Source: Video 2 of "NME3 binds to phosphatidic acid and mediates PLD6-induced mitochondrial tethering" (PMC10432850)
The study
The authors study NME3, a nucleoside diphosphate kinase family protein located on the mitochondrial outer membrane, in cultured mammalian cells and with purified components. They ask how it relates to membrane lipids, to the mitochondrial phospholipase PLD6 and to mitochondrial dynamics.

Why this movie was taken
To follow where NME3 lies on mitochondria over time in a living cell. A Cos-7 cell (African green monkey kidney line) transfected with NME3-GFP was imaged by spinning disc confocal microscopy in a single focal plane. No other treatment is stated. Only NME3-GFP is shown, displayed in yellow on black; brighter means more NME3-GFP signal. Right panel: a wide view of the cell, scale bar 5 µm, with a cyan box. Left panel: the boxed area magnified, scale bar 1 µm, with a printed clock running from 0 to 181 sec. The caption gives a 5-s interval, but the file has about 128 distinct frames, so the true frame spacing is unsure; use the printed clock.

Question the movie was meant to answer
How is NME3-GFP distributed over the mitochondria, and does this distribution change over time, and if so where and when?

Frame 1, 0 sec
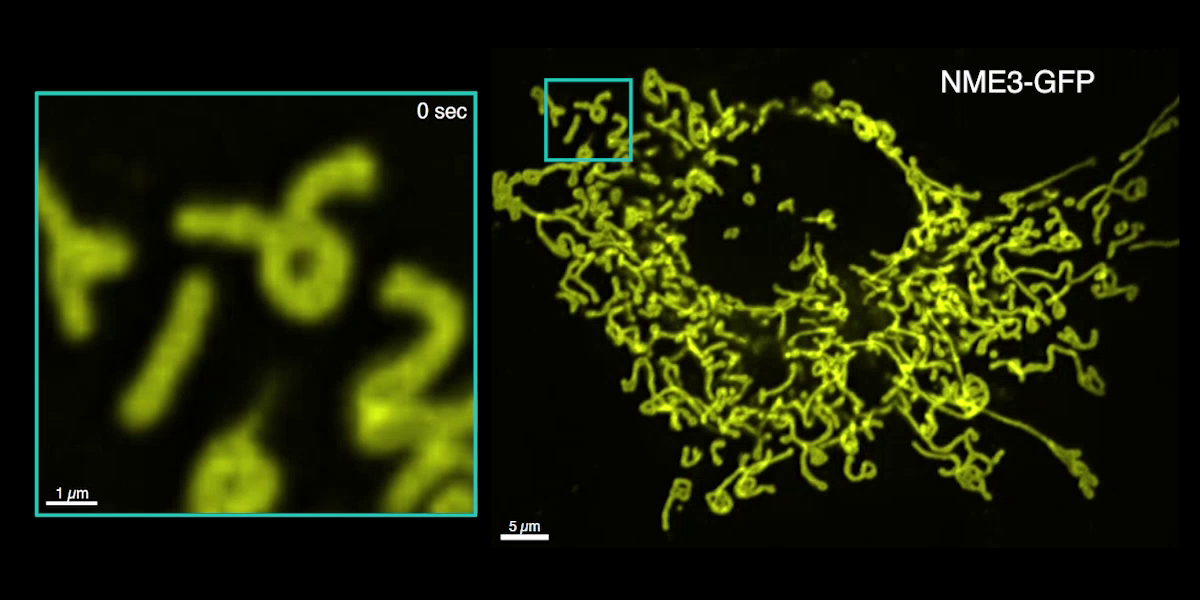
Mitochondria in this Cos-7 cell carry NME3-GFP on their outer membrane, the surface where they meet, fuse and divide. In mammalian cells generally, mitofusins join outer membranes, OPA1 joins inner membranes and Drp1 drives division. All three are GTPases, and nucleoside diphosphate kinases can use ATP to regenerate GTP. Feeding GTP is not the only possible role, though: in patient fibroblasts NME3 restored mitochondrial dynamics without catalytic activity but not without oligomers (PMC10938004), which favours a structural job. PLD6 converts cardiolipin to phosphatidic acid, a lipid that favours fusion, so NME3 could link lipid cues to dynamics. The movie tests whether NME3 stays spread along the membrane or gathers at particular places and times.

At this moment NME3-GFP coats the mitochondria almost continuously, tracing tubules around the unlabelled nucleus and out to the cell edge, with little signal in the cytosol. Many tubules are curled or looped, and those in the magnified periphery are short and mostly separate, so individual contacts can be followed. Within that periphery NME3 is brightest, about 1.7 times the typical tubule, where a bent mitochondrion folds back and meets a neighbour. That may be local enrichment, but two overlapping membranes would look the same in one focal plane. A ring-shaped mitochondrion nearby also extends a thin, faint process, probably a narrow tubule being drawn out by motors or one leaving focus. Whether such tips and contacts concentrate NME3 needs later frames.

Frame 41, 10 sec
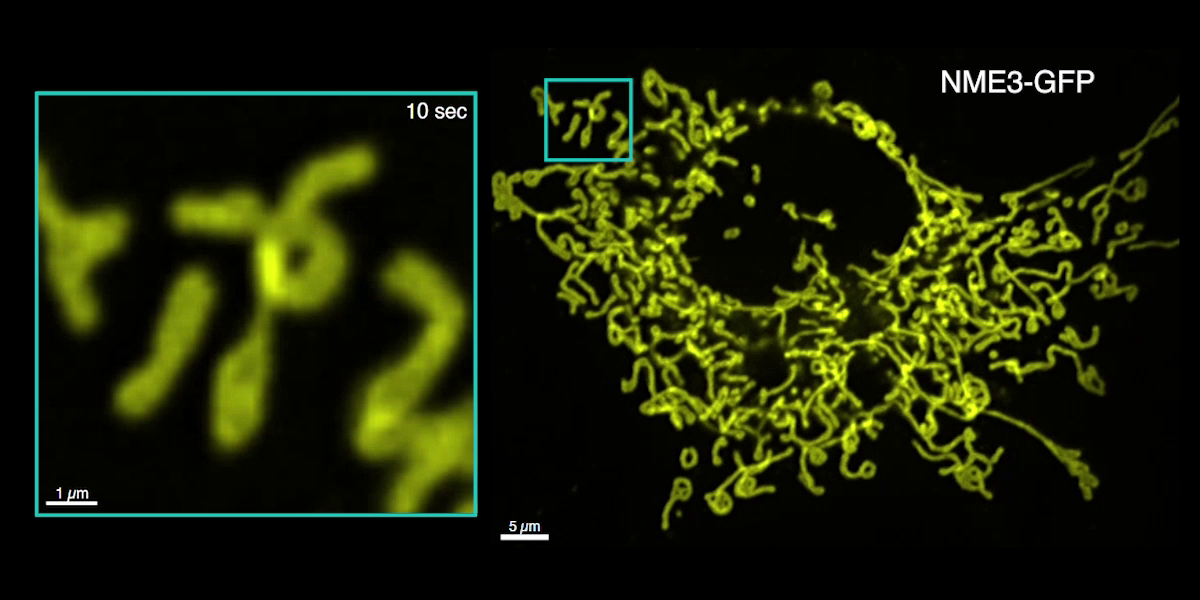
The ring-shaped mitochondrion has reached its looped neighbour, and NME3 is now strongest where they touch. Its thin process nears the loop by 5 sec. By 10 sec the body has narrowed and followed it, and a sharp NME3-bright strip about 1.1 µm long lies along the near side of the loop. This supports the earlier idea of a tubule being drawn out. A micron or more in 10 sec fits pulling by motors; in Cos-7 cells the motor KIF5B is known to extend and retract thin mitochondrial tubules along microtubules (PMC7478960), though no motor or track is labelled here.

The strip appears within one 5-sec step, while NME3 elsewhere on both mitochondria stays even. It is about twice as bright as a typical tubule. The connecting process carries about 0.7 of the typical tubule signal and the far side of the loop about 1.1, so laying the process over the loop would give nearly the strip's brightness. Simple overlap can therefore explain most of it. Alternatively, NME3 could diffuse along the outer membranes and be held at the contact, perhaps by lipid or by binding across the gap. The contact shows tethering at most; fusion cannot be judged without a marker of content mixing.

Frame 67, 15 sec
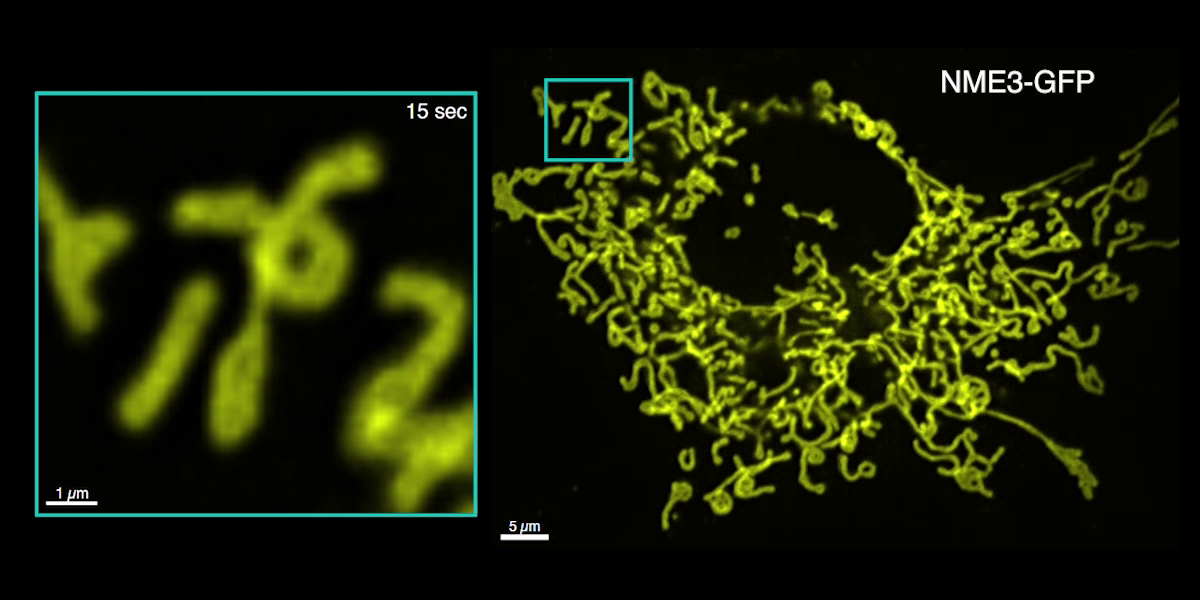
The NME3-rich strip at the contact disperses while the two mitochondria stay joined. Within one 5-sec step, the sharp strip weakens to a softer patch on the near side of the loop, yet the narrow process still links the loop to the body below. NME3 enrichment here is therefore brief and does not simply follow contact.

Outer-membrane proteins generally diffuse fast enough to spread over a micron in a few seconds, so NME3 was probably released from whatever held it. One possibility is that the outer membranes have merged, removing the paired surfaces and letting NME3 mix into the loop; the continuous outline fits, but does not prove it. Alternatively, the tip may have shifted so that less membrane overlaps, or moved slightly out of focus.

At the other contact, where the bent mitochondrion meets its neighbour, NME3 stays bright and if anything strengthens, so the loss is local rather than bleaching.

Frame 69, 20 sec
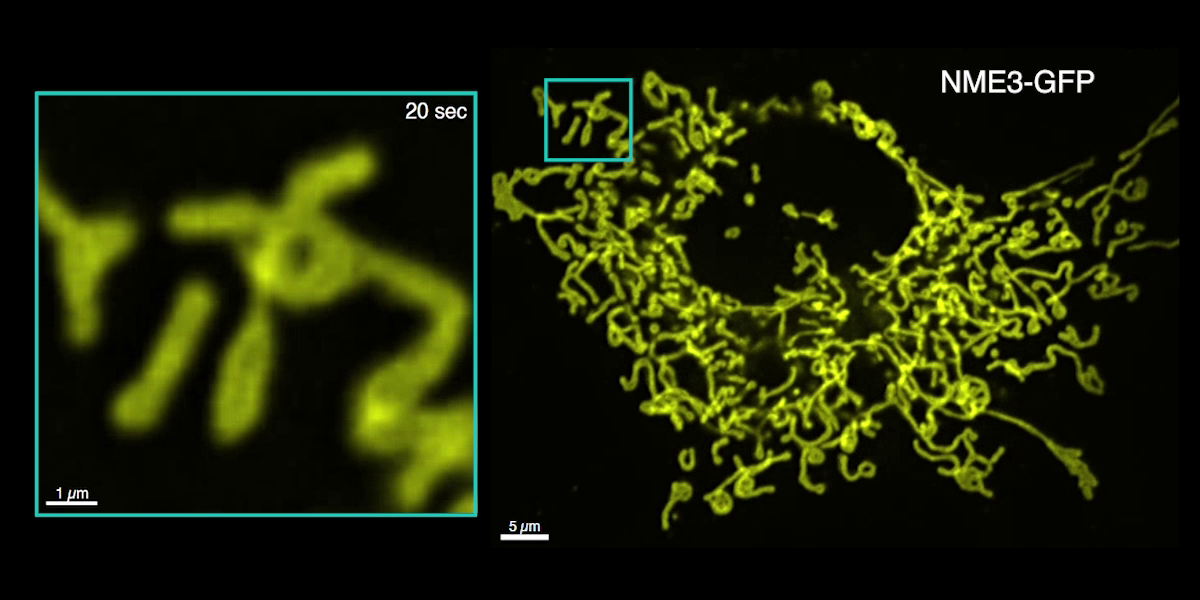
The bent mitochondrion now reaches the loop from the opposite side, giving the loop a second partner. Its free end, about 0.8 µm away at 15 sec, extends across the gap within one 5-sec step, and the arm straightens into a tubule running to the loop. Motor pulling probably drives this, as guessed for the first approach, although the loop also broadens toward the arm.

NME3 shows no bright strip at this new junction; its signal is even from arm to loop. Touching is therefore not enough to concentrate NME3 immediately. Recruitment may need a later step, such as tighter tethering or a lipid change, or a brief enrichment may have fallen between time points. An end-on contact also stacks little membrane, so overlap may have helped brighten the first strip.

At that first contact, a small NME3-rich patch persists where the narrow process joins, unchanged in strength since 15 sec, so the dispersal seen earlier was incomplete. The bent mitochondrion's other contact also stays bright.

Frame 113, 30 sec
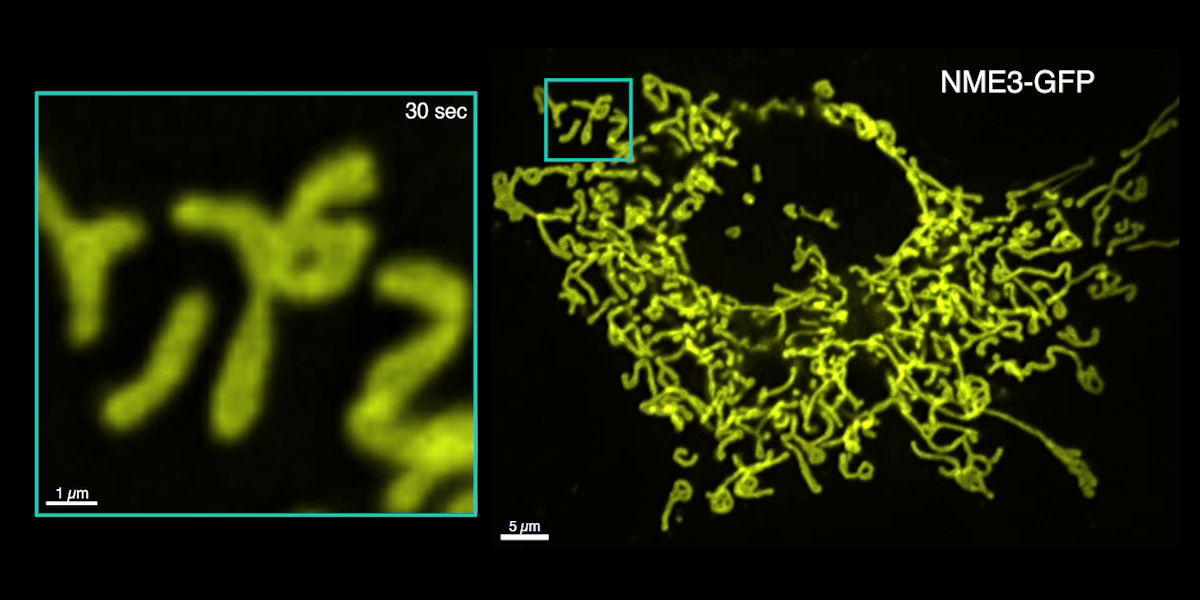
The bent mitochondrion lets go of the loop, while the first partner stays joined. By 25 sec its arm has drawn back, leaving a clear gap, so this contact lasted no more than about 10 sec. The loop keeps a blunt corner facing the gap: it may have been pulled outward before a tether released, or kept a piece of the arm after division. Brief "kiss-and-run" fusions are known in other cells, but this movie cannot tell fusion from touching. NME3 concentrated at neither the junction nor the new free ends at the recorded times, so any role there needed no visible build-up.

At the first contact, the residual NME3-rich patch is gone by 25 sec. By 30 sec the process has thickened at its upper end and runs smoothly into the loop and its side arm, with even NME3. Clustering followed by dispersal into a lasting, continuous junction fits outer-membrane fusion better than before, though rearranged overlap remains possible.

A further NME3-bright patch peaks at 25 sec, at about 1.8 times the typical tubule signal, where the bent mitochondrion's lower neighbour meets another tubule. It softens by 30 sec, so transient brightening is not special to the first contact.

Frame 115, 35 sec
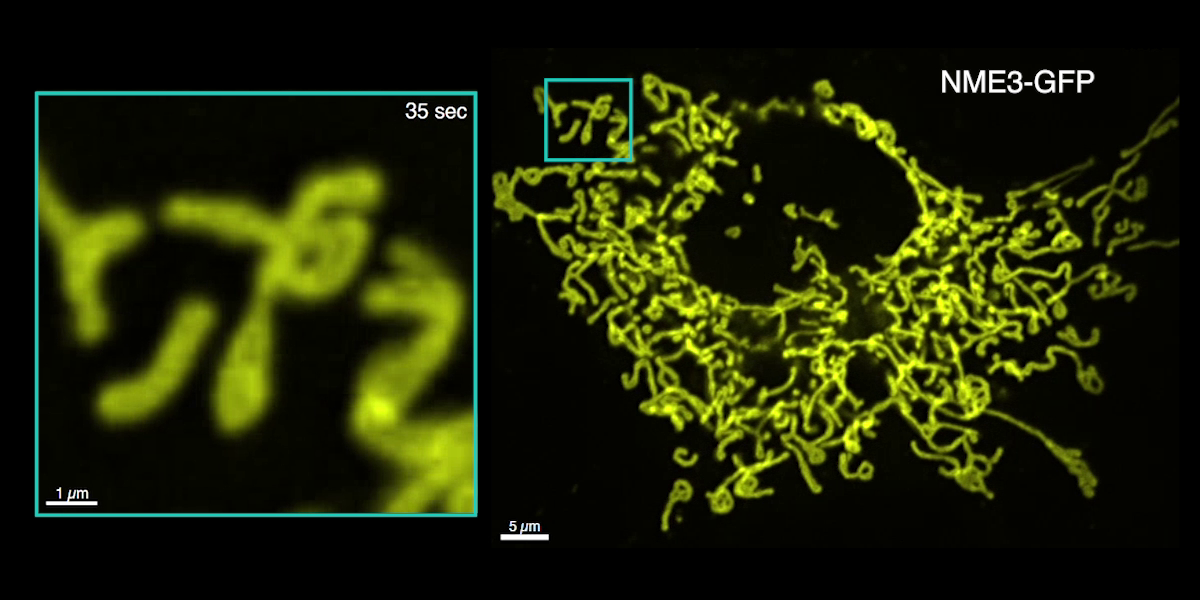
NME3 gathers more tightly at the bent mitochondrion's long-lasting contact with its lower neighbour. Over this 5-sec step its diffuse brightness there sharpens into a compact spot about half a micron wide, rising from about 1.65 to 1.9 times the typical tubule signal. Meanwhile the other bright patch, where that neighbour meets a further tubule, keeps fading, so the two sites change independently. The long-lasting contact has persisted since the start without NME3 dispersing as it did at the first contact, so NME3 is probably being held there as the membranes stay closely paired. A change in how the two tubules overlap could also brighten it.

The same mitochondrion's free end now forks, with a fainter second branch pointing toward the loop. This is probably a thin tubule drawn out from the bend, or a part of the mitochondrion coming into focus. NME3 is not concentrated at its tip, again suggesting that a free end alone does not recruit it.

The first partner stays joined to the loop, but its body becomes more teardrop-shaped below a narrow neck. The junction itself keeps nearly even NME3, so no new clustering accompanies this stretching.

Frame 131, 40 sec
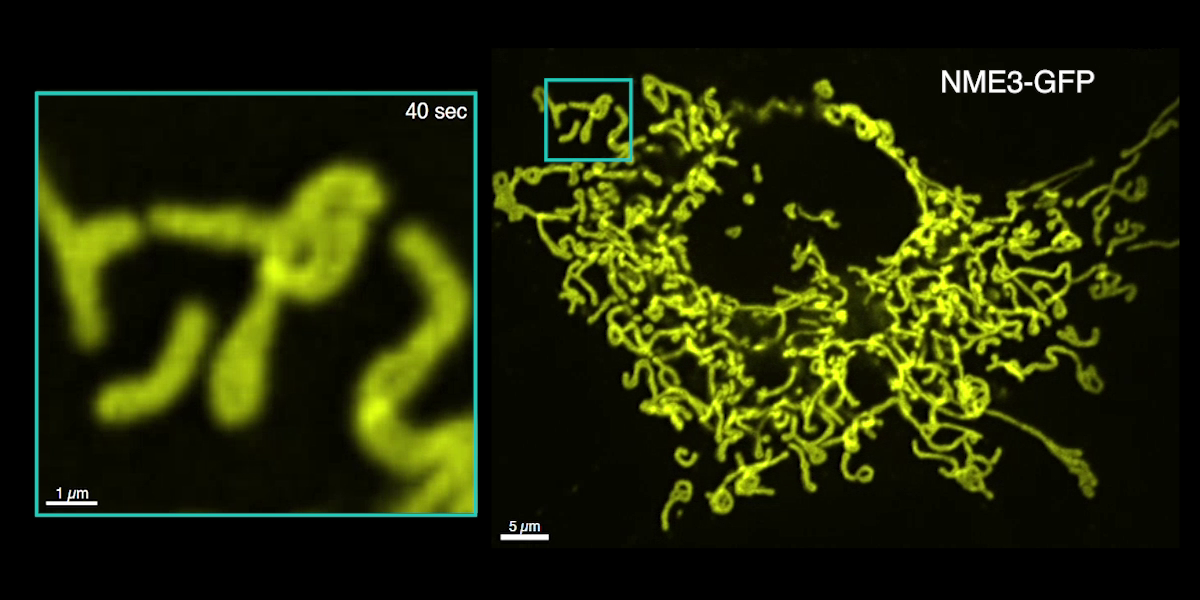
NME3 gathers again at the first contact, as a compact spot where the narrow process meets the loop. This junction had an even coat at 35 sec, and the spot appears within one 5-sec step while the adjoining tubules stay even. Its return weakens my earlier reading that dispersal there marked completed outer-membrane fusion. The membranes may still be two tethered surfaces that hold NME3 intermittently. Alternatively, the neck just below the spot may be preparing to divide, or the tip may simply overlap the loop again.

At the long-lasting contact, the NME3 spot dims and the sharp corner opens into a smooth curve joining both tubules. Fusion with release of NME3 would fit, but so would one mitochondrion unfolding with less overlap.

The bent mitochondrion's fork resolves to a single tip, as the arm beside it disappears, probably by retracting or swinging into line. The loop's side arm reaches almost to its other neighbour, without visible NME3 enrichment at either tip.

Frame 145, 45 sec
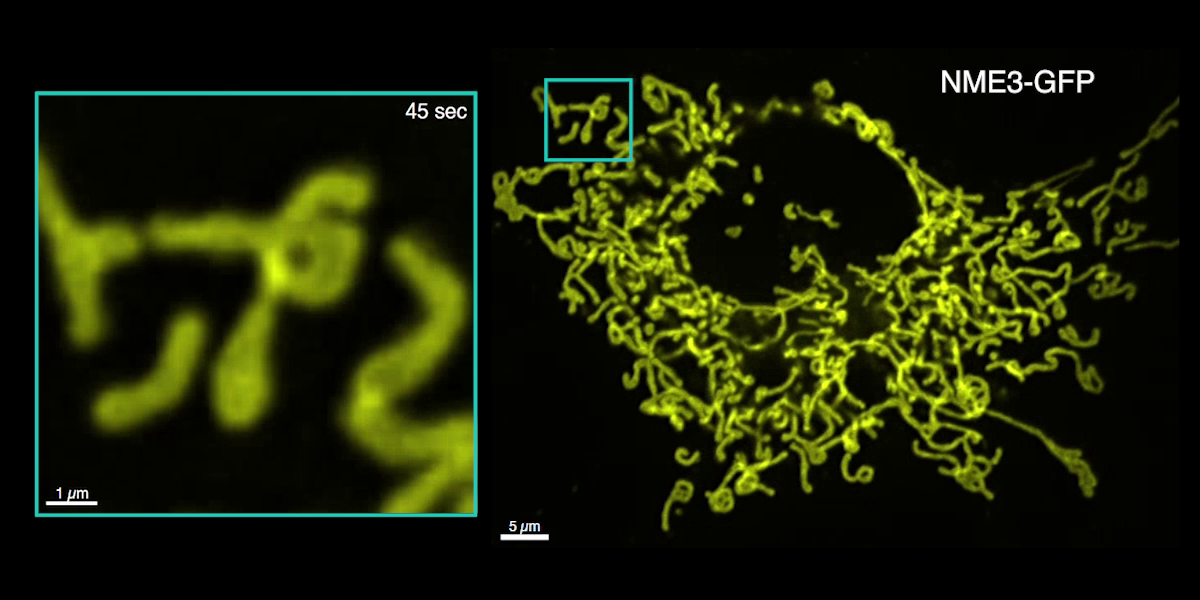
NME3 stays concentrated at the first contact while the loop around it rearranges. Over this 5-sec step the spot lengthens into a short strip, roughly 0.7 µm long, along the side of the loop where the narrow process joins. The rest of the loop and the teardrop-shaped body keep an even coat. Persistence through this movement suggests that NME3 is held at paired membranes, although the process lying over the loop's edge could still add signal. The neck below remains intact, so there is no division yet.

The loop also loosens: its hooked upper arm separates from the ring along one side, leaving a slit. Those two surfaces lay close together at 40 sec without a comparable NME3 build-up, so closeness alone again seems insufficient.

At the long-lasting contact, NME3 dims further, and the curve bends back into a corner. That reversal makes the smooth curve weak evidence for fusion; flexing or changing overlap explains it equally well.

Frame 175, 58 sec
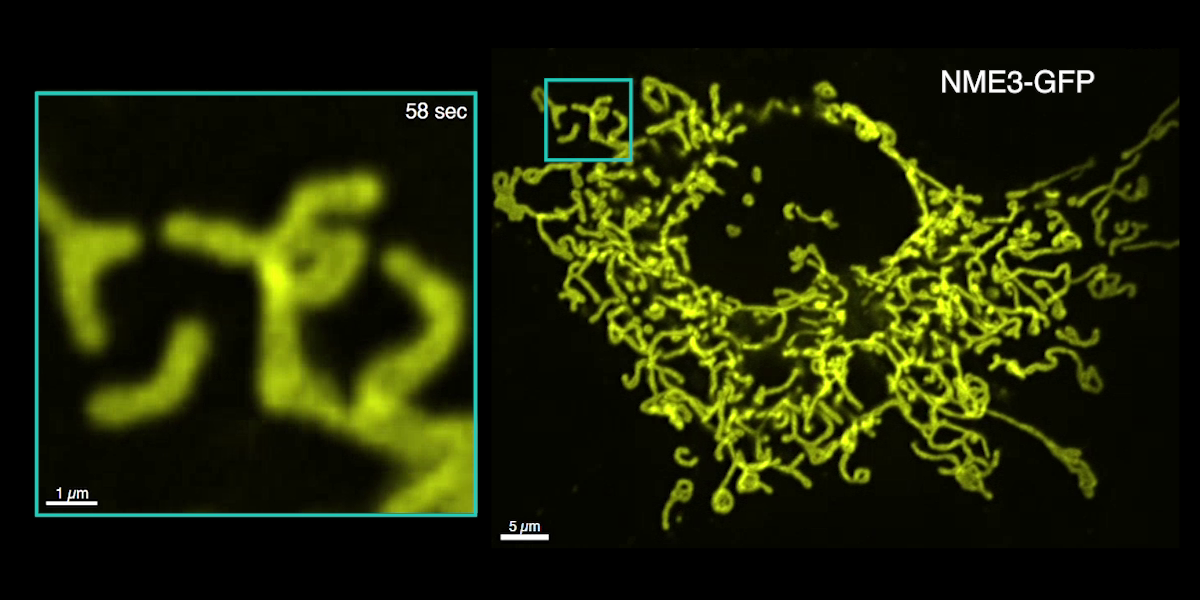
The first partner mitochondrion now reaches out from its far end and bridges the loop to the bent mitochondrion. At 53 sec its teardrop body broadens and puts out a short, faint protrusion. By 58 sec this has become a thin process crossing the remaining gap of about 0.7 µm to the corner at the long-lasting contact. Motors are again the likely pullers, though none is labelled. Meanwhile the body slims and the narrow neck fills out to a tubule, so the neck was probably stretched rather than preparing to divide, as I had suggested.

NME3 at the first contact is a compact spot, about 0.9 µm long, at 53 sec, then stretches to about 1.1 µm down the straightened neck at 58 sec without a clear loss of strength. NME3 is therefore held there while its mitochondrion is reshaped, or the straightened process now lies over more of the loop. The new process carries little NME3 at its tip. The corner it meets brightens modestly, but it was already enriched and the mitochondria look slightly brighter overall, so new recruitment is unproven.

The loop's side arm draws back from its other neighbour without NME3 gathering at either end.

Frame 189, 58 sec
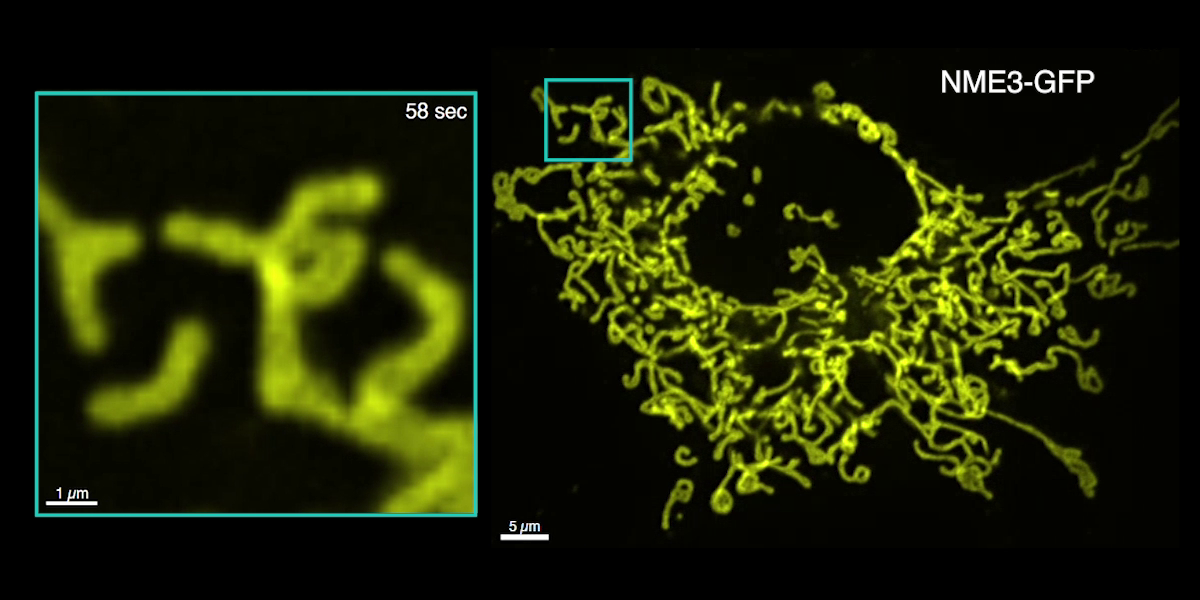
The mitochondria do not visibly change here, because the movie holds the same 58-sec time point. NME3 still marks the first contact and the corner at the long-lasting contact, but this adds no evidence that it is retained there, and the new bridge between the mitochondria cannot be called stable yet.

The held view does help compare sites across the cell. NME3 coats nearly every tubule, and its brightest small patches lie in the crowded region beside the nucleus, where many tubules meet or cross. Some may be contacts like those followed at the periphery, but stacked membranes are at least as likely there, so the sparse periphery remains the better place to judge true enrichment. The next time point must show whether the bridge lasts and whether NME3 gathers along it.

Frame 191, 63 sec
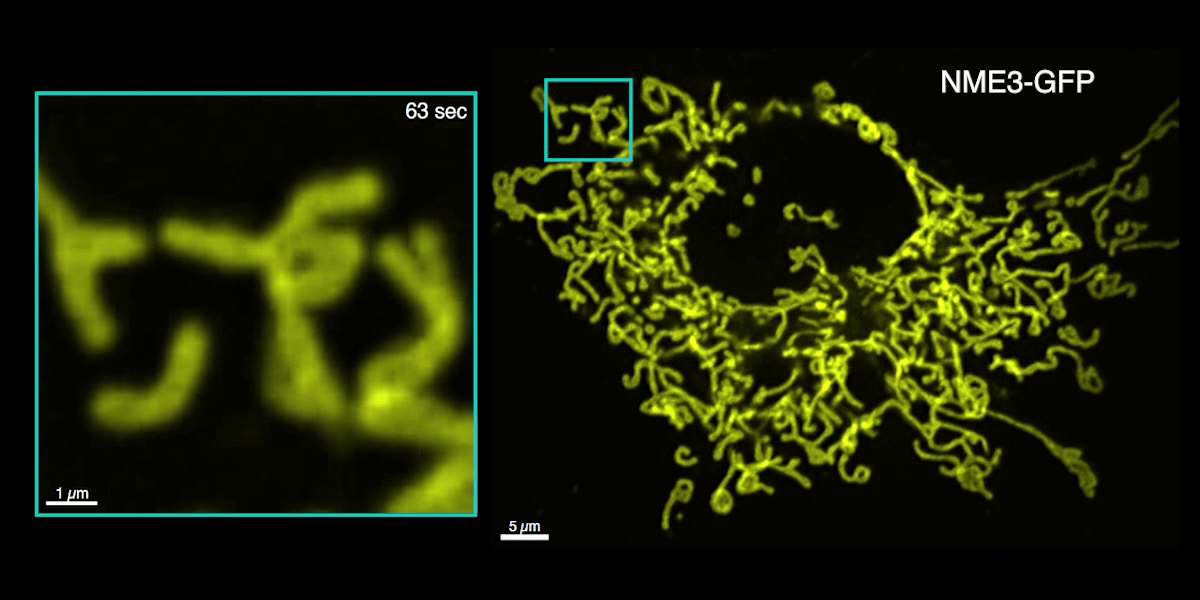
The bridge does not last: the first partner mitochondrion pulls back from the bent mitochondrion, so this contact held for less than about 10 sec. Its thin process shortens, leaving a narrow dark gap, and the body becomes a broad wedge below a narrow neck. Elastic recoil after a tether released, or opposing motor forces, could do this; division of a briefly fused bridge cannot be excluded.

NME3 shifts in opposite directions at the two neighbouring contacts. It fades to a weak patch where the first partner joins the loop, but sharpens into a compact, bright spot at the long-lasting contact. That spot lies where the bent mitochondrion meets its lower neighbour, not on the retracted tip, so NME3 probably reconcentrates between those paired membranes. Tighter folding, or membrane left by the bridge, could add overlap.

The bent mitochondrion's free end forks again, as at 35 sec, suggesting a real second branch moving in and out of focus. Neither tip concentrates NME3.

